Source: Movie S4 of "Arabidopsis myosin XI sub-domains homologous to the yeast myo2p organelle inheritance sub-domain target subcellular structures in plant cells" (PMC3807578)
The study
The authors fuse YFP to short (42 amino-acid) pieces of the tails of Arabidopsis class XI myosins, called PAL sub-domains, which lack the motor. They express them transiently in Nicotiana benthamiana leaf epidermal cells by Agrobacterium infiltration, and examine where the fusions go and how the cells behave.

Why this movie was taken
It follows one fusion, YFP::At XI-K PAL, infiltrated alone. Yellow is YFP fluorescence; there is no second marker. Not every cell in an infiltrated leaf expresses the construct, so brightness can differ between cells. Single-panel confocal time-lapse, 10 frames about 3.3 s apart (calculated from the printed clock), from 0 to 29.385 s. Elapsed time is printed at lower left and upper right. Scale bar 50 µm.

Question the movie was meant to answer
Where is the YFP signal in these cells, and what, if anything, happens to the labelled structures over time?

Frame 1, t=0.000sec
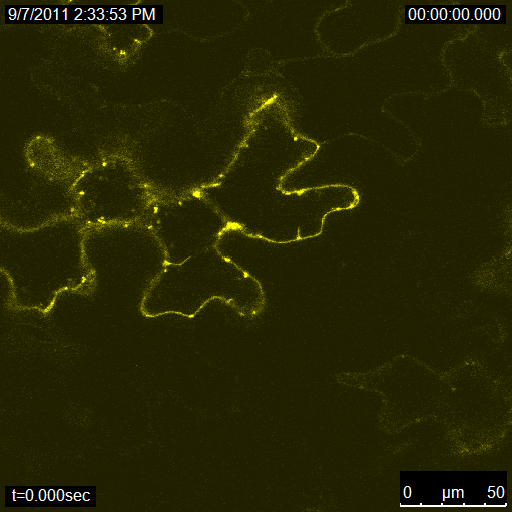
These are lobed pavement cells of the leaf epidermis, each mostly filled by a central vacuole that presses the cytoplasm into a thin layer under the wall, with strands crossing the vacuole. In plant cells generally, class XI myosins walk along actin bundles, carrying organelles and driving cytoplasmic streaming. Their tails help select cargo. The PAL piece of XI-K has no motor, so it cannot walk by itself; it can reach a structure only by binding something there, and any directed travel would have to come from its host, perhaps through the cell's own myosins. Transiently expressed longer XI-K tails slow Golgi bodies and peroxisomes in tobacco leaves (PMC4033215), so the movie asks both where this fragment sits and whether its structures still move.

At the start, the fusion marks the peripheral cytoplasm of the expressing cells, leaving the vacuoles dark, and collects in puncta roughly 1–2 µm across along the cortex. In other work, shorter XI tail pieces gave more diffuse cytoplasmic label and few puncta (PMC1802837), so part of this signal may simply be free fusion. A labelled bridge, probably a cytoplasmic strand, spans the neck of the brightest cell, and the two largest patches sit at its feet, as pooled cytoplasm or clustered bodies. In the same cell's lower lobe a thin, bent transvacuolar strand leaves the cortex and continues faintly to the opposite wall, and a spike about 5 µm long enters the vacuole of the next lobe. Neighbouring cells are much dimmer, consistent with uneven expression. The puncta could be organelles, vesicles or protein aggregates; without a second marker their identity is open, and one frame cannot show motion.

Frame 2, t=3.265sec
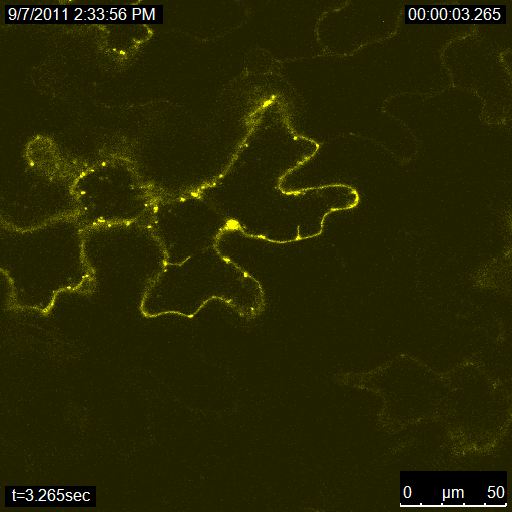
The cytoplasm of the expressing cells is being redistributed, while many labelled bodies stay anchored. Within 3.3 s the labelled bridge across the cell's neck loses most of its signal, so that strand has either thinned or slipped out of the optical section. At one foot, an elongated labelled stretch about 8 µm long on the adjoining wall gives way to a row of separate puncta; at the other, the large patch becomes rounder and more compact. Cytoplasm draining from a thinning strand into its feet would explain the second change. Such rapid rearrangement suits actin- and myosin-driven cytoplasmic flow, probably powered by the host's own motors, though motors are not seen here.

Other puncta hold position along the lower lobes and at the base of the transvacuolar strand, whose inner part bends slightly. They may be tethered, pausing or inert aggregates. In other leaf cells, organelles can travel several micrometres per second, so a punctum could pass its neighbours between frames; I would not assign individual paths or speeds yet.

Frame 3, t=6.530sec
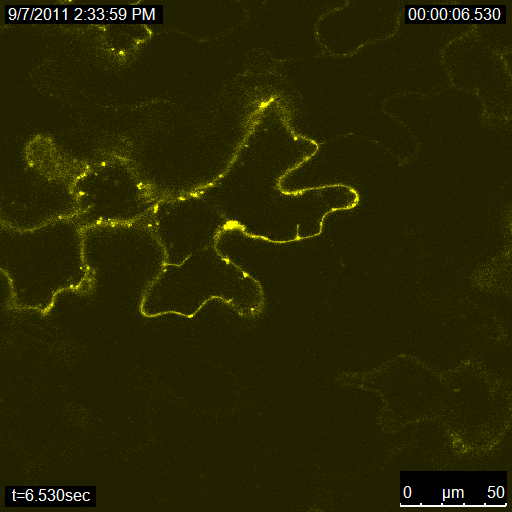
Streaming continues in the cortical cytoplasm, but only part of the labelled population moves with it. The large patch, compact a moment ago, spreads along the wall into an elongated mass roughly 10 µm long, and the cytoplasm leading away from it thickens. A single rigid aggregate should not reshape within 3.3 s, so pooled cytoplasm or a loose cluster of bodies is more likely. Its earlier rounding was therefore transient.

Near the small rounded profile, a pair of puncta appears on a shoulder that lacked them, while one below it disappears. Host motors may have carried them there, but arrival from another focal depth is equally possible.

Puncta along the lower lobe stay within about a micrometre of their previous sites, and the bent strand barely changes. The spike in the next lobe, by contrast, has lengthened in both intervals, from about 5 to nearly 7 µm, so it is probably a cytoplasmic strand extending, or tilting into focus, rather than a fixed wall feature. Moving and stationary bodies thus share one cell: this fusion has not abolished motility, though without a control the movie cannot show whether it slows it.

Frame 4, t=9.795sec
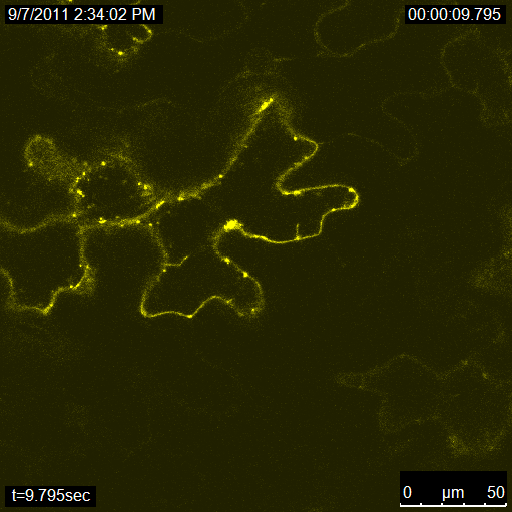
Traffic continues along the wall that joins these cells, but the labelled bodies there behave as individuals rather than drifting together. On the wall rising from the left-hand junction, the cluster in the middle of the row disperses into diffuse signal, while the puncta flanking it stay put. At the junction itself, an elongated body now lies along the wall, slightly displaced and turned from its earlier orientation. Neighbours that move and pause separately suit intermittent, probably actin-based transport better than bulk flow or sample drift, although loss of focus could also remove puncta.

Along the wall left of this junction, the puncta are respaced, some perhaps advancing about 4 µm toward it. That would be roughly 1 µm/s, a plausible myosin-driven speed, but their identities are uncertain.

The transvacuolar strand is beginning to change: its faint far half, which reached the opposite wall, loses about half its signal, and its inner tip thickens. The spike has reached about 7 µm. The large patch shortens slightly and looks lumpier, favouring a loose cluster of bodies. The lower-lobe puncta remain fixed after nearly 10 s, so a tether or immobile aggregate becomes more likely there than a brief pause.

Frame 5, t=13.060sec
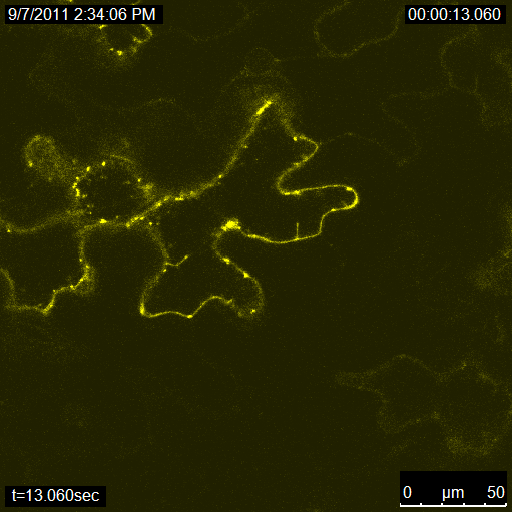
Cortical traffic still rearranges most strongly around the left-hand junction. The elongated body there keeps its site to within about a micrometre and only softens, while a string of closely spaced puncta forms on the wall about 10–15 µm behind it. The string therefore need not come from that body: puncta already on the wall, some of which have advanced roughly 3–4 µm per frame toward the junction (about 1 µm/s), could have gathered there. That speed lies within the 0.6–1.5 µm/s mean range reported for organelles in N. benthamiana (PMC4591342). In the cell to the left, a single punctum climbs along the wall by about 4 µm in two steps, near 0.6 µm/s, one of the clearer directed paths so far.

Puncta around the small rounded profile are also respaced. The bent strand persists but now carries a distinct punctum at its inner tip, so it may be a route for cargo, although pooled cytoplasm at a strand tip would look similar; its far half has almost gone. Signal concentrates at the left corner of the lower lobe, while the two puncta on that lobe's opposite side hold position after 13 s, strengthening the case for tethering or aggregation there. The large patch stays lumpy and in place.

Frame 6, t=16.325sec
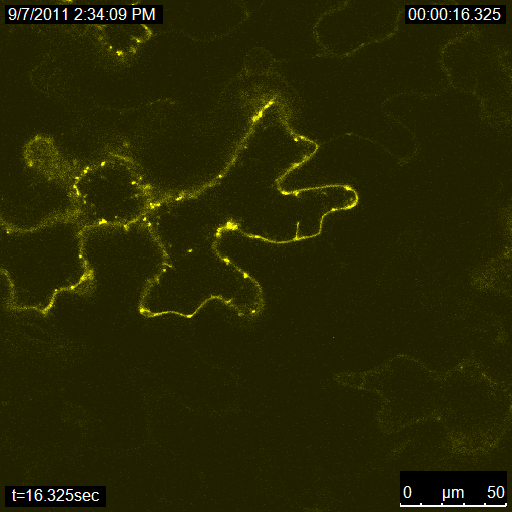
The transvacuolar strand, already fading on its far side, now breaks out of view: its inner part leaves the optical section, only a short stub remains at the cortex, and a single punctum sits in the cell interior about 3–4 µm beyond the former tip. If this is the tip punctum seen before, it moved at roughly 1 µm/s, either carried along the strand by host myosins on actin or swept along as the strand straightened or swung out of focus. A body truly free in the vacuole is less likely.

Near the left-hand junction, the string of puncta loosens as its middle dims, while its ends stay within about 1.5 µm, and a second compact body appears beside the one at the junction, so clustering there is brief. The body at the upper junction also resolves into a short row, and puncta appear beside the large patch, which stays put. In the cell to the left, the climbing punctum takes a third step, making nearly 6 µm in 10 s along one line, which suits motor-driven transport better than wandering.

The two puncta on the lower lobe still hold position after 16 s, so immobility is local, not cell-wide. The spike is not among the fixed structures: it has crept to about 8 µm.

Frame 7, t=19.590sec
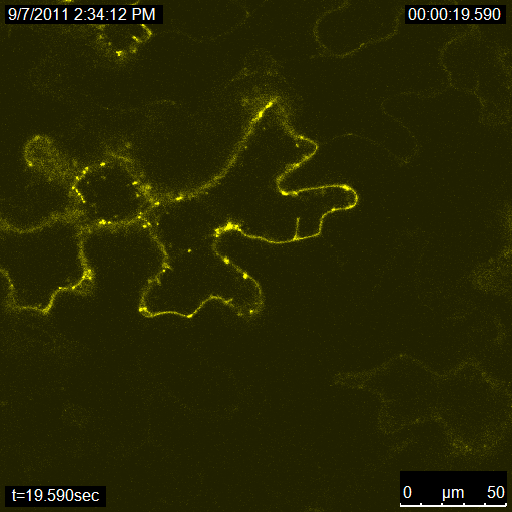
The lone punctum in the cell interior is now stationary, shifting by less than about half a micrometre, while traffic continues around it. A body drifting freely in the vacuole would probably have wandered, so it is more likely held on a cytoplasmic strand too thin or too far out of focus to see clearly. If it did travel there along the strand, it has since paused. Stop-and-go movement is common for myosin-driven organelles in other plant cells.

The right-hand shoulder shows the opposite switch: a punctum that had kept its cortical site for 16 s is gone from it, and one lies about 3 µm inside, so a tethered body has probably been released at close to 1 µm/s. The spike in the next lobe also speeds up, gaining about 2 µm to reach 10 µm, which suits an extending strand or one swinging into the focal plane.

Around the left-hand junction, the labelled bodies regroup into several separate puncta just below it, and one disappears from the wall rising to the upper junction while its neighbour nearer the left-hand junction stays. Selective loss suggests independent transport or departure from focus rather than bulk flow.

The large patch stays in place but looks more granular, supporting a cluster of bodies. The two lower-lobe puncta remain fixed after nearly 20 s.

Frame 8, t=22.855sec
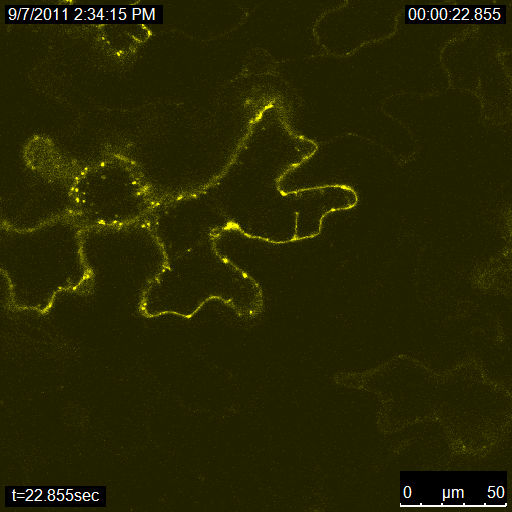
The interior punctum is probably riding on a transvacuolar strand after all. It stays within about half a micrometre of its last position but dims, and a faint labelled line now runs through it, roughly between the old cortical stub and the large patch. This supports a cytoplasmic tether rather than a body loose in the vacuole. The dimming probably means the punctum is slipping out of focus. The spike in the next lobe lengthens again, by about 2.5 µm to nearly 13 µm, and carries a bright tip, so strands are changing in two lobes of this cell at once.

Cortical bodies keep moving separately. The tight string along the left side of the small rounded profile spreads into spaced puncta. A punctum brightens about 7 µm beyond a stationary one on the wall rising from the left-hand junction; a faint body already lay close to that site, so a rise into focus is likelier than a fast run along the wall. The body released at the shoulder lies about 2 µm further inside and is dimmer.

The large patch becomes smoother while the granules on its left dim and spread, so their clustering is reversible, unlike one solid aggregate. The two lower-lobe puncta remain fixed after nearly 23 s.

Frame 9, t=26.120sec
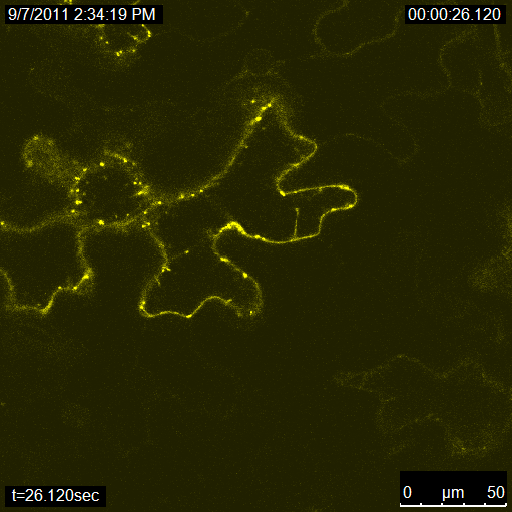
The large patch behaves like a loose cluster that the cytoplasm keeps loading and unloading: it now thins into an arch about 12 µm long along the wall, and a separate body appears farther along on its right. If that body left the patch, it covered roughly 8–11 µm, about 3 µm/s, feasible for host myosins, though it may have risen into focus. The body at the upper junction again resolves into a short row of puncta.

Strands keep remodelling. The interior punctum brightens and shifts a little over 1 µm back toward the cortex, and a faint strand now links it to the wall. This strengthens the tether and shows that its pause was temporary. Because plant myosins XI walk one way along actin, the return more likely reflects strand movement or oppositely oriented filaments. The spike gains another 2 µm to about 14–15 µm, and a very faint bridge again spans the cell's neck, a few micrometres from where the first one ran, so a strand may be re-forming or drifting back into focus there.

Below the small rounded profile, two of three puncta vanish while the brightest stays. The upper lower-lobe punctum stretches slightly along the wall; its partner stays fixed after 26 s.

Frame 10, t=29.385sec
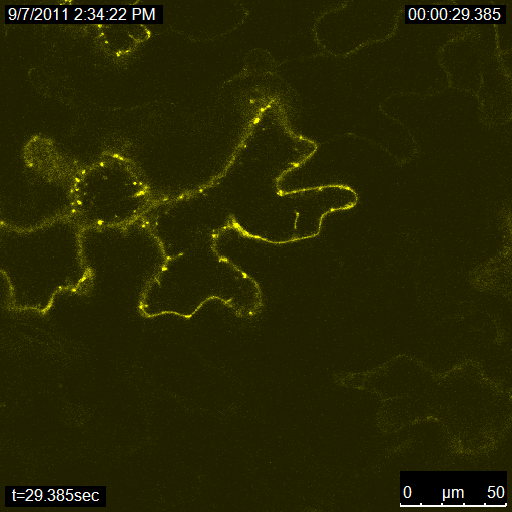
The transvacuolar strand is still being remodelled. Its tip punctum moves another 2.5 µm toward the cortex, roughly 0.8 µm/s, while the strand becomes shorter and brighter with a distinct punctum at its base. Two successive steps toward the cortex suit retraction or swinging of the strand, or transport by host motors along it. The spike in the next lobe reverses: its tip draws back by about 2 µm, and a dark gap of about 4 µm opens between its base and the cortex. A strand still has to be joined to cytoplasm somewhere, so this piece is more likely tilting through the focal plane than floating free, and part of its earlier lengthening may have been tilt as well.

The large patch loses its arch, leaving separate puncta on one side and a tapering wedge on the other, again a loose cluster. On the wall from the left-hand junction, the middle of three puncta disappears while its neighbours stay.

The two lower-lobe puncta remain within a micrometre of their starting sites after 29 s, though the upper one has flattened along the wall. The fusion therefore marks peripheral cytoplasm, strands and puncta, some mobile and some apparently tethered; the puncta's identity and any effect on their speed remain open without a second marker or a control.

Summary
In these pavement cells a thin cytoplasmic layer surrounds a large vacuole, and strands of cytoplasm cross it. The motorless fusion labels this cytoplasm and puncta within it. Some puncta are probably carried by host myosins on actin, though neither is visible here. By 6.5 s the labelled bridge across one cell's neck had faded and puncta had regrouped at its feet. The large patch at one foot was granular at 16.3 to 19.6 s, a thin arch at 26.1 s and a tapering wedge at 29.4 s, so it is probably a loose cluster or pooled cytoplasm. The bent strand faded from its far side from 9.8 s and left the section by 16.3 s, leaving an interior punctum; a straighter strand was short and bright there by 29.4 s. In the next lobe a spike lengthened from about 5 µm to 8 µm by 16.3 s and 14–15 µm by 26.1 s, then drew back and lost its base.

Both bright lower-lobe puncta stayed within a micrometre of their starting sites once a slow sample drift of about 0.9 µm is removed.

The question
The movie answers this partly. Location is clear at the level of compartments: every frame shows YFP in peripheral cytoplasm, strands and puncta, with dark vacuoles. The puncta's identity is not shown, because there is no second marker, and in other work shorter XI tail pieces labelled mainly cytoplasm with few puncta (PMC1802837). Labelled structures do change: puncta regroup along walls, the patch reshapes and strands remodel throughout. One punctum in the left cell moved nearly 6 µm in 10 s, about 0.6 µm/s, within the mean range for organelles in N. benthamiana (PMC4591342). Motility therefore persists. Roughly 60% of puncta still had a counterpart within 1 µm after 3.3 s, and under a third after 26 s; a companion movie matching the paper's mCherry-Golgi description, at the same interval, gave about 64% and 40%. That shows no obvious arrest, but the structures, cells and magnification differ, so it cannot show whether the fragment slows traffic. Sampling every 3.3 s in one plane leaves most paths and speeds uncertain.

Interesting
First, the spike's extension, fastest (0.6–0.8 µm/s) between 16.3 and 26.1 s, could be a new transvacuolar strand forming. The lengthening is clear; growth rather than a strand tilting into focus is uncertain, because a 4 µm gap opens at its base at 29.4 s. Its bright tip need not mean PAL binding: plain GFP can also mark strand tips (PMC4411111). Fast z-stacks with an actin marker, with and without latrunculin B, would test this.

Second, the rounded profile already carries puncta at the start, and the bright ones roughly double (about six to eleven) while the total signal there stays level. Regrouping of existing label or a small focus change is therefore likelier than recruitment, with low confidence. Volume imaging with a photoconvertible fusion would separate these.

Third, mobile and nearly fixed puncta share one cell, and single bodies seem to switch: one at the shoulder held still for 16 s and then left the cortex, and one in the left cell moved about 3 µm in 6.5 s and then paused for about 10 s. This favours one kind of body changing its tethering over two separate kinds, though truly inert aggregates may exist too. Co-expressed Golgi, peroxisome and endosome markers, faster tracking and FRAP would test identity and exchange.

